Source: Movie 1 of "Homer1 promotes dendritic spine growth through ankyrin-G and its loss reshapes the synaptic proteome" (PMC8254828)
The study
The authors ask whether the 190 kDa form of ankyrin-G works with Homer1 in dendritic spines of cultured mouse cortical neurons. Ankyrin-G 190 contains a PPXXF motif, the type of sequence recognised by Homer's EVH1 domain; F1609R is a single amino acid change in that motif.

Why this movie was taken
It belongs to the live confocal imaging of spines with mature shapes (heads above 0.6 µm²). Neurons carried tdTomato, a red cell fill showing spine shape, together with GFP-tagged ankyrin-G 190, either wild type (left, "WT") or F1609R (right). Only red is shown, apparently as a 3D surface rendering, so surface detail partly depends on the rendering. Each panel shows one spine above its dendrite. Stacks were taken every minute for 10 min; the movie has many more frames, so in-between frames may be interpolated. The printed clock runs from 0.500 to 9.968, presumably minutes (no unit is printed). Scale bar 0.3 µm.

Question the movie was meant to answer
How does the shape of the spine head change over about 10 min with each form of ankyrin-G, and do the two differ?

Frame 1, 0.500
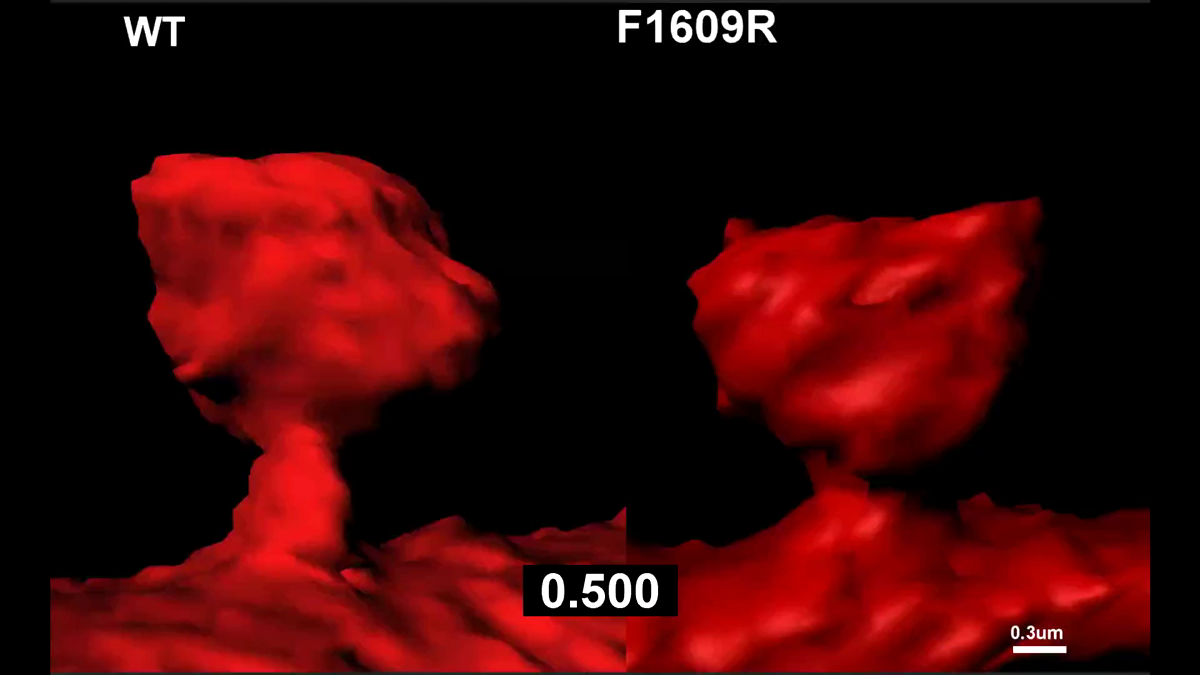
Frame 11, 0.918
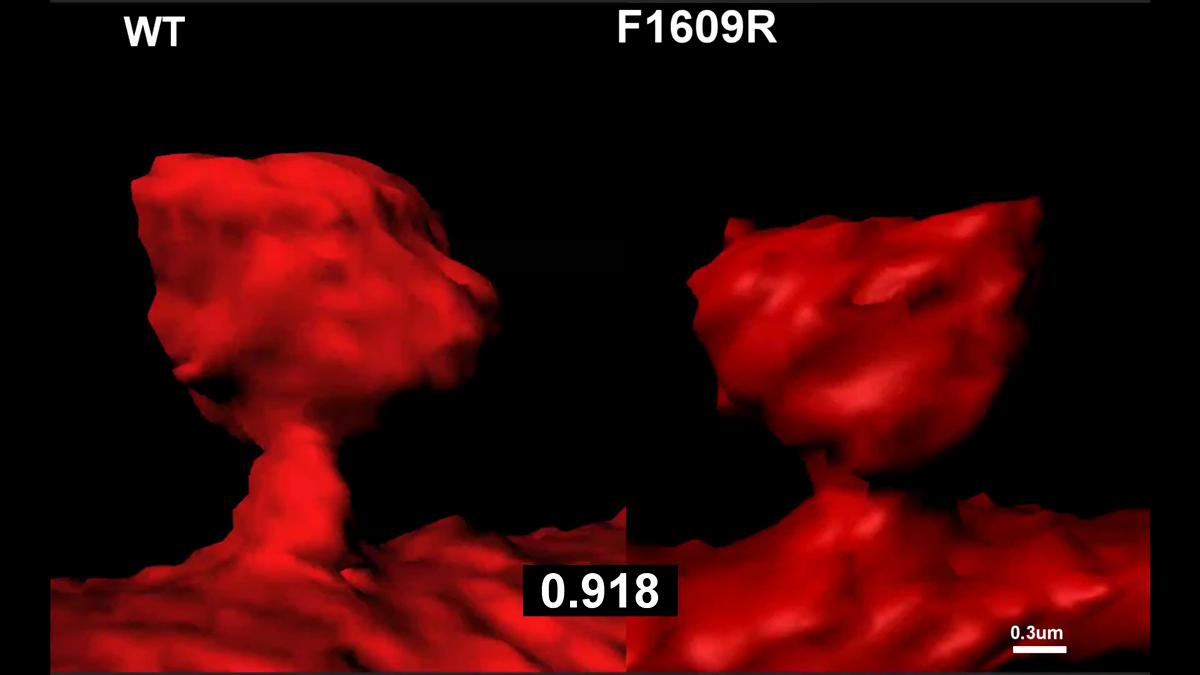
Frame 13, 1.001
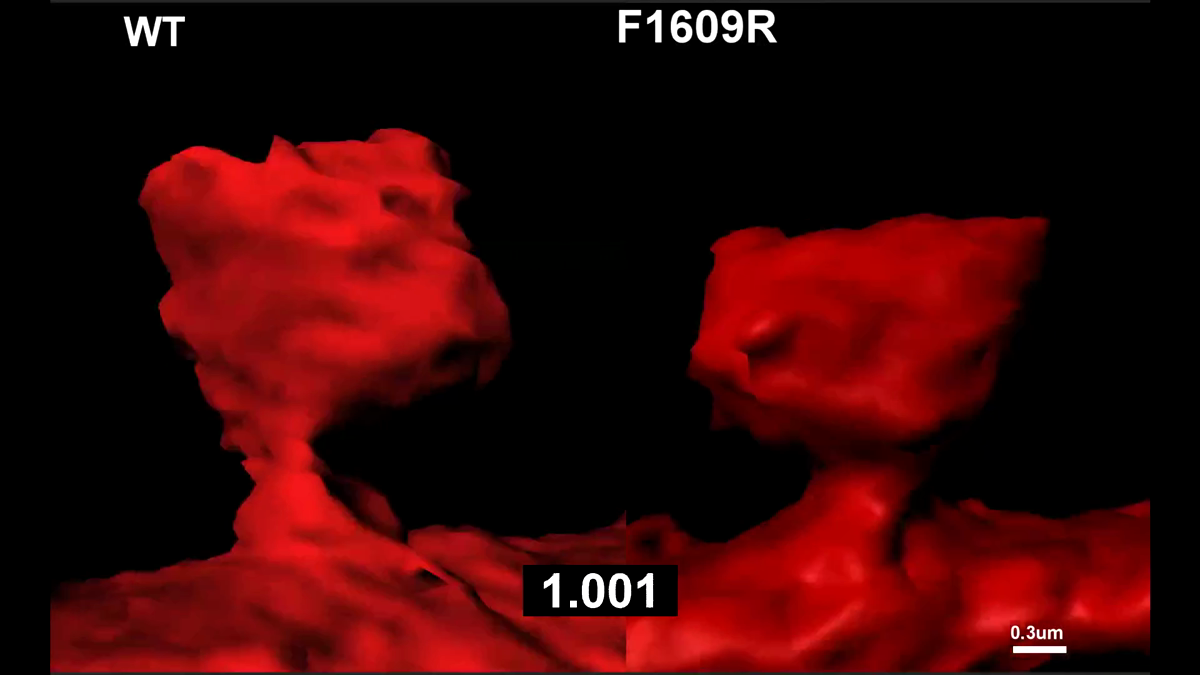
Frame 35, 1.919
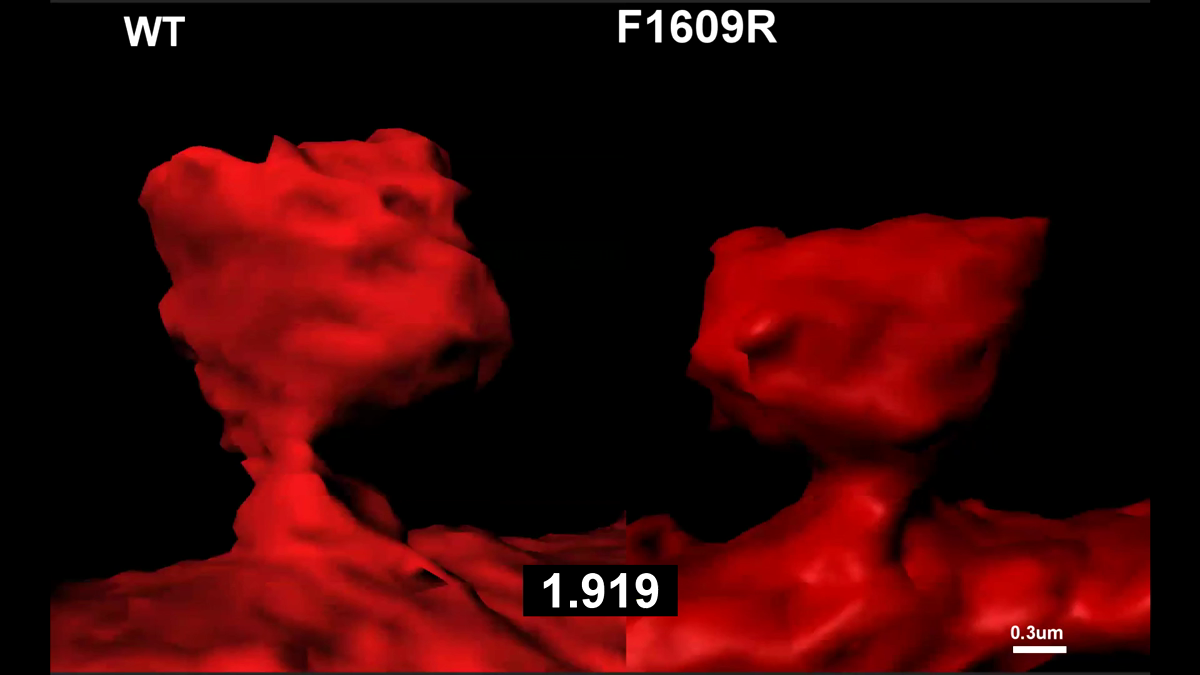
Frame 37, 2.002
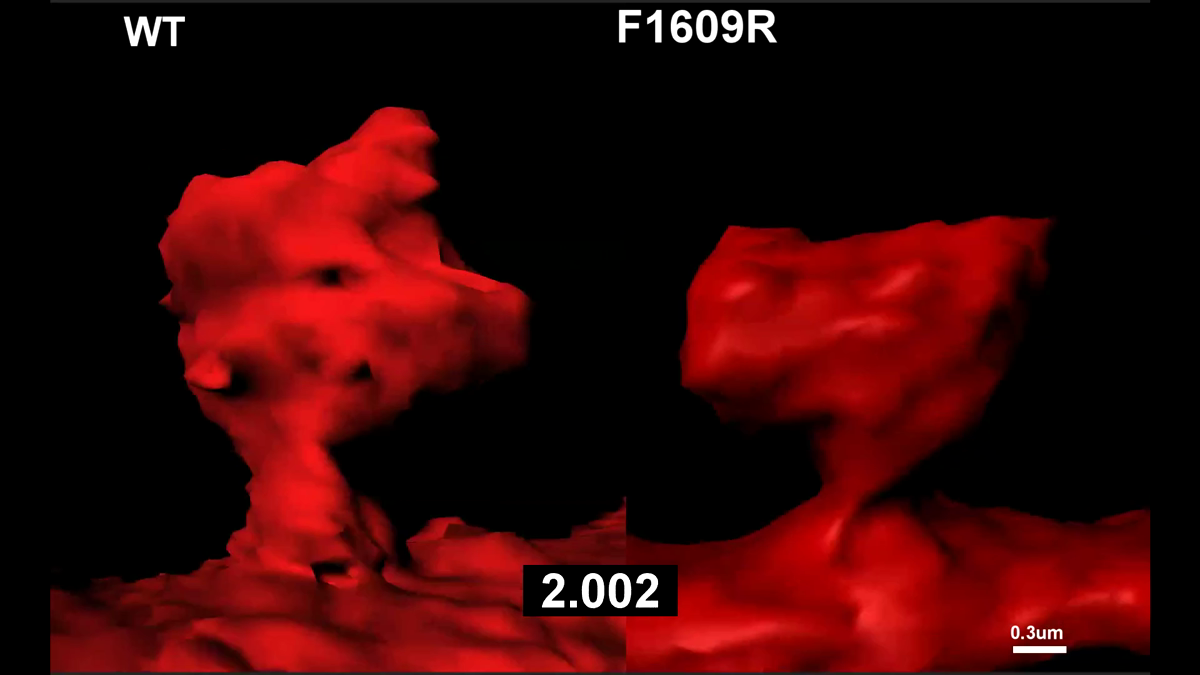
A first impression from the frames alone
The wild-type head reshapes more than the F1609R head, the reverse of a simple 'anchor' model. Seen: over nine stack-to-stack changes the wild-type head raises, splits and withdraws lobes by up to about 0.4 µm. The F1609R head mostly moves 0.1–0.2 µm around a lasting shape. The wild type moves more in six changes, about equally in two and less in one. Known: Homer1 binding maintains a stable ankyrin-G pool in the spine head, and ankyrin-G links membrane to spectrin-actin. Inference: a scaffold that only stiffens the head should make the bound (wild-type) form quieter. The opposite pattern suggests that Homer1-bound ankyrin-G may transmit actin pushing to the membrane or concentrate actin regulators, giving a mature spine its capacity to remodel. It rests on one spine per form, and the wild-type surface is rougher, so noise could inflate its motion.

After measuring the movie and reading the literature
Homer-binding ankyrin-G spine reshapes more; paper says so
In the one pair of dendritic spines shown, the head carrying normal ankyrin-G changed its outline more than the head carrying the Homer-binding mutant in 8 of 9 one-minute steps, and the paper itself plots this same difference for 16 and 18 spines.

What could not be tested comes first. There is one spine per form, no other movie, no fixed-cell noise floor and no actin readout. The cause of the difference in this pair is therefore inferred.

The observation holds. The movie contains ten stacks, each held still with short cross-fades, so there are nine changes. With heads aligned, the wild-type outline moved 0.061 um per minute on average and the F1609R outline 0.042 um. The wild type moved more in eight of nine steps, and in seven to nine under other settings. Local top-edge movement reached 0.28-0.61 um in the first four wild-type steps, against at most 0.08 um in the mutant. The reader's 0.4 um is fair for lobes, not for the whole outline.

The reader worried that surface roughness inflates wild-type motion. Coarse shape changed more in the wild type in eight or nine of nine steps at all five settings, and in all five steps before its neck appears to break. The change also accumulated, from 0.086 at one minute to 0.216 at nine, while the mutant went from 0.057 to 0.074. Independent noise should not accumulate, although slow dimming could, and the wild-type head does dim. Against this, fine roughness was equal at two settings but somewhat higher in the wild type at three. The dendrite edge, meant as a noise floor, moved more in the wild type away from the spine but more in the mutant nearer it. Noise is thus unlikely to explain all of the difference, but is not excluded.

The source paper already makes the comparison. Fig. 4 is titled for it and the text cites this movie. Perimeter and morphological index dynamics were higher in 16 wild-type spines than in 17 GFP or 18 F1609R spines; area dynamics did not differ. Analysis was blinded. The mutant was more mobile by FRAP. The authors call the result remarkable and infer that a stable ankyrin-G pool is needed for normal remodelling, with beta-spectrin as a possible effector. That a better-held scaffold goes with a more changeable head is their own conclusion. Fig. 3 and the supplements add no live dynamics.

The reader goes beyond the paper only in suggesting transmitted actin force or concentrated actin regulators. Homer condensates can bundle actin in vitro, which makes a link plausible. Yet the beta-I spectrin actin-binding domain enlarges heads and quiets them, so the sign cannot be assumed.

Verdict: seen in the pixels, already plotted in the source paper, mechanism untested.

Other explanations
1. Imaging or surface-threshold noise larger in the WT panel. For: dendrite edge away from the spine moves 2-2.5 times as much in WT; the WT neck disconnects from frame 133, as a dim neck under a fixed threshold would (inference); roughness slightly higher at three of five settings. Against: gross change grows with lag, whereas WT dendrite-edge change does not grow in two of three windows; 5 of 5 steps before the neck gap. About 25-30% as main cause in this pair; 10-15% for the paper's result (judgement).
2. Spine-to-spine variation or a chosen example. About 40% that it contributes; n is one per form.
3. Size. WT mean area is larger (2.32 against 1.94 um2), but scale-normalised change remains larger. About 10%. 3D orientation cannot be tested from one view.
4. The mutant acts negatively on endogenous arrays, as the authors raise. F1609R bars are below GFP in Fig. 4e and 4g with no significance marked. About 20%, not exclusive.

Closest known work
PMC8254828 (source, opened): nearest; same comparison, same direction, population plotted. It does not name an actin-pushing mechanism. What is left as new is only the lobe-scale, accumulating character in one pair.
PMC10031057 (opened, passages): palmitoylation and lithium alter ankyrin-G 190 mobility in spines; the passages read concern protein mobility, not head motion.
PMC9356056 (review, opened, passages): repeats the Homer1-ankyrin-G stable pool.
PMC10322149 (opened, passages): Homer-containing condensates promote actin polymerisation and bundling; the passages read do not concern ankyrin-G.
PMC3031527 (opened, passages): the beta-I spectrin actin-binding domain enlarges heads but reduces morphing, the opposite sign.
PMC2666743 (not opened, search abstract only): Homer2 binds Cdc42 and drebrin in spines.

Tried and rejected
'Rough WT surface alone inflates motion': made unlikely, not excluded; gross shape differs in 8-9 of 9 steps, but roughness equality holds in only two of five settings.
'Threshold or neck-cut choice': rejected for direction, not for the morphological index range.
'WT neck disconnection causes it': rejected, 5 of 5 earlier steps agree.
'Frames are independent data': rejected, ten stacks.
'0.4 um everywhere': rejected; local lobes only.
Dendrite edge as noise floor: inconclusive, depends on the window. My earlier statement that the WT dendrite moves about 2.5 times as much holds only for windows away from the spine.

